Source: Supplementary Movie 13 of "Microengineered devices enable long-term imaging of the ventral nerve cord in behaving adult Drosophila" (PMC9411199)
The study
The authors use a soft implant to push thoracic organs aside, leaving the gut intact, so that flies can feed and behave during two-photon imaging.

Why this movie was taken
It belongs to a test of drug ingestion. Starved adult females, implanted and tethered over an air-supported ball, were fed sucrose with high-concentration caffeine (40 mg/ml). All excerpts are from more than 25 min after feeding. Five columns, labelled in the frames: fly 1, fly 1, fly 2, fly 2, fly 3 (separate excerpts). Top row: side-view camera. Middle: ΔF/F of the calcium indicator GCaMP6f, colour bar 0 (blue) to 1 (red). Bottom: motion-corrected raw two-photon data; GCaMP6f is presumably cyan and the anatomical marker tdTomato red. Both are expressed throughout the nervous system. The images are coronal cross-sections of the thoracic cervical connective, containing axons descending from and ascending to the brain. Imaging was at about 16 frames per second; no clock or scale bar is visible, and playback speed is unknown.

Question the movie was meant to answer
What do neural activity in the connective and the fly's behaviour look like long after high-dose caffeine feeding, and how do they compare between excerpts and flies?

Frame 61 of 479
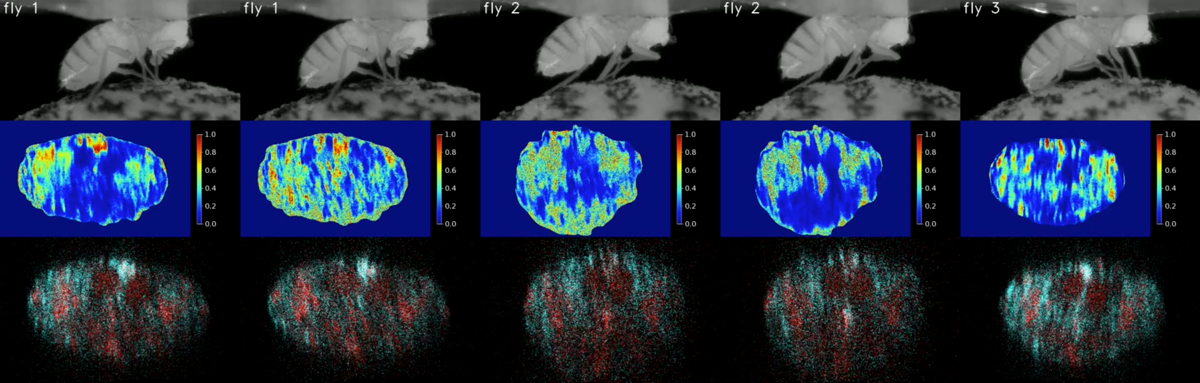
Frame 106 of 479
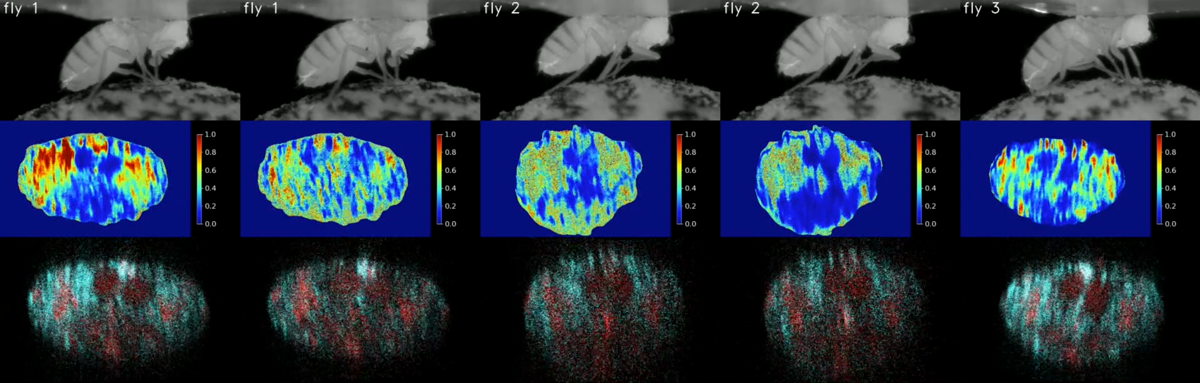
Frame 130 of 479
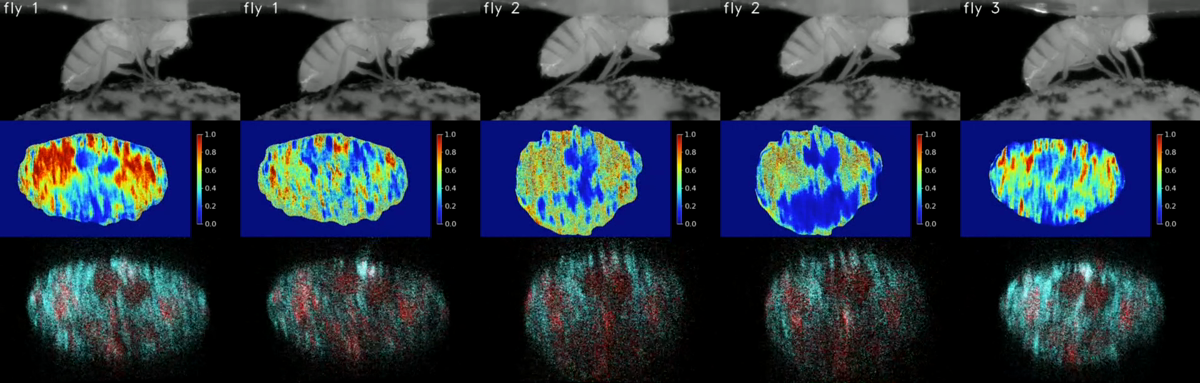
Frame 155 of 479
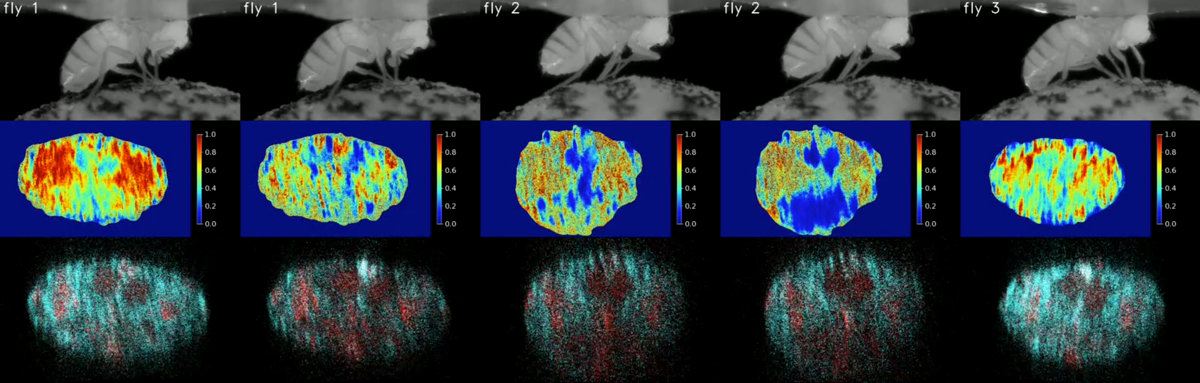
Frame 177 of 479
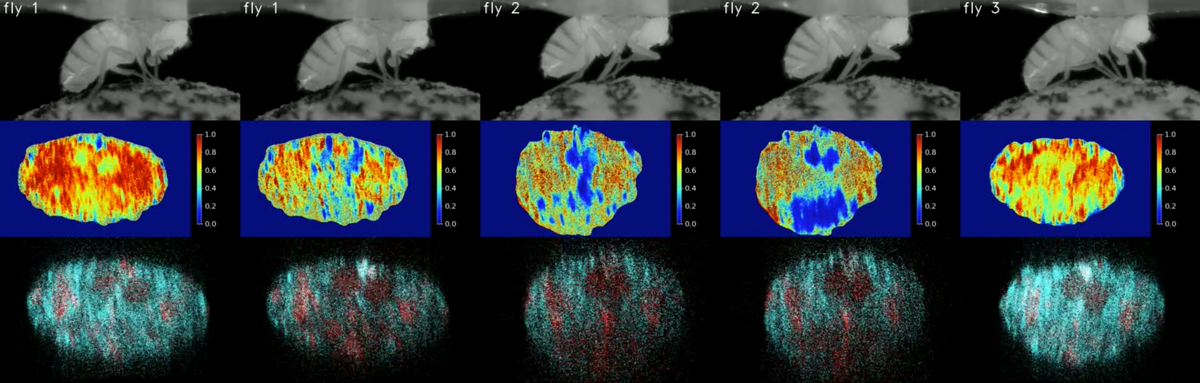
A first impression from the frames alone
Slow, ordered calcium wave crosses nearly the whole connective while the flies keep standing. Frames show calcium rising in dorsolateral axons, then in medial and ventral axons, approaching a near-global maximum and receding over hundreds of frames without stepping. Raw GCaMP6f rises too. Adjacent axons with presumably different functions join a smooth advance, which is hard to explain by a motor command. Known candidates are spreading depolarisation or potassium waves, neuromodulatory drive, and caffeine-driven release from calcium stores. Preserved posture and fly 3's small foreleg shifts argue against complete conduction failure. The mechanism is inferred, and the excerpts were evidently selected for the wave.

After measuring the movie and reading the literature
Calcium waves after caffeine, already reported by authors
In all five excerpts, from three standing flies that had drunk concentrated caffeine, calcium rises in an ordered way across the cable of axons joining brain and nerve cord, which the source paper itself reports, plots and names this movie after.

The mechanism cannot be tested from this movie, and the phenomenon is the source paper's own result. No voltage, potassium or brain recording accompanies these images.

What is seen is clear. In five of five excerpts, from three flies, the raw calcium signal across the neck connective rises 1.5 to 3.6-fold in display units, peaks near frame 240 and recedes. Clipping is negligible and the red marker changes much less than green. The flies barely move, whereas the same measure gives large values in columns with walking. The exception is fly 3, which moves its legs and the ball at about frames 10 to 28, as its signal begins to rise.

Order is also seen. Lateral axons reach half their rise before ventral axons in five of five excerpts. The giant fibres peak after the ventral axons in four of five, but not in fly 3, and reach half-rise after them in only three of five. The advance is not simply smooth: position smoothed over neighbours explains 34 to 64 per cent of timing, and the remaining fine texture repeats between odd and even frames. That shows local differences, not that axon type causes them. A fixed timetable for each fly is not established: the fine texture repeats between fly 2's excerpts (0.76) but weakly between fly 1's (0.37), against 0.22 to 0.34 between flies. Dimming dorsal axons are clear in one excerpt only.

Movies 10 to 12 show one wave in twelve columns, the late high-dose column, and its trace matches fly 1's first excerpt. There is therefore no independent repeat, though sucrose and low-dose excerpts lack waves. The paper's comparison uses three flies per group.

The paper states that waves appear only after the high dose, cross the entire connective, accompany a rigid pose with micromovements and run dorsal to lateral to ventral, giant fibres last. It plots this in Figure 4 and Supplementary Figure 13, and discusses store release against firing. 

I lean, at about 45 per cent, to a toxic system-wide excitation or depolarisation recruiting axon groups at different times. Store release and a wave within the connective remain live. A locust study says spreading depolarisation does not enter connectives, while poisoned flies show repeated potassium surges and coma; neither was caffeine. Nothing substantive is left as new.

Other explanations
1. Spreading depolarisation or potassium wave moving within the connective itself (about 20%). For: slow, near-global, recurrent; a position gradient is present in 5 of 5 and smooth position explains up to 64% of timing; repeated potassium surges are known in ouabain-poisoned fly brain. Against: repeatable fine texture; a locust paper states SD does not enter connectives; no visible collapse. Not tested.
2. Caffeine-driven release from calcium stores (about 25%). For: known pharmacology, raised by the authors, who think it may be unlikely after ingestion. Against: ordered and self-limited, which is not decisive. Not tested.
3. Neuromodulatory or motor-state drive (about 7%). Against: larger than walking fluctuations and no walking (paper). Rigid co-contraction remains possible.
4. Optical, focus or scaling artefact (about 3%). Against: raw signal rises, red rises less, order differs by region.

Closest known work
Nearest: PMC9411199 (the source; opened). Same movie, waves, order, posture and controls; it leaves nothing substantive as new. Only my extra numbers on fine-scale timing are unreported.
PMC3236231 (opened): repeated potassium surges and comas before death in ouabain-treated flies. Same: recurrence under poisoning. Differs: coma, brain, no calcium imaging, propagation not measured.
PMC5579280 (opened): locust ganglion SD at about 1.8 mm/min, said not to enter connectives. Differs: cold trigger, electrodes.
PMC2137934 (not opened, abstract): SD-like events in locust ganglia. 
PMC8044138 (not opened, abstract): SD ending seizures in mouse. 
PMC6197219 (not opened, abstract): earlier VNC imaging method.

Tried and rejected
Display scaling: rejected, raw signal rises. Clipping and frozen frames: too few. Motion peaks every 30 frames: probably codec keyframes. Pure planar front: minority of variance, though a smooth position map reaches 34-64%. Measurement noise as the cause of fine texture: split-half rho 0.79-0.95. Duplicate excerpts in fly 2: traces differ (r 0.31). Giant fibres last as a universal rule: fails in fly 3 by peak and in excerpts 4 and 5 by half-rise. A stable fly-specific timetable: not supported in fly 1. My earlier wording that identity matters more than position is withdrawn. Speed: not computed. First script failed on an import.

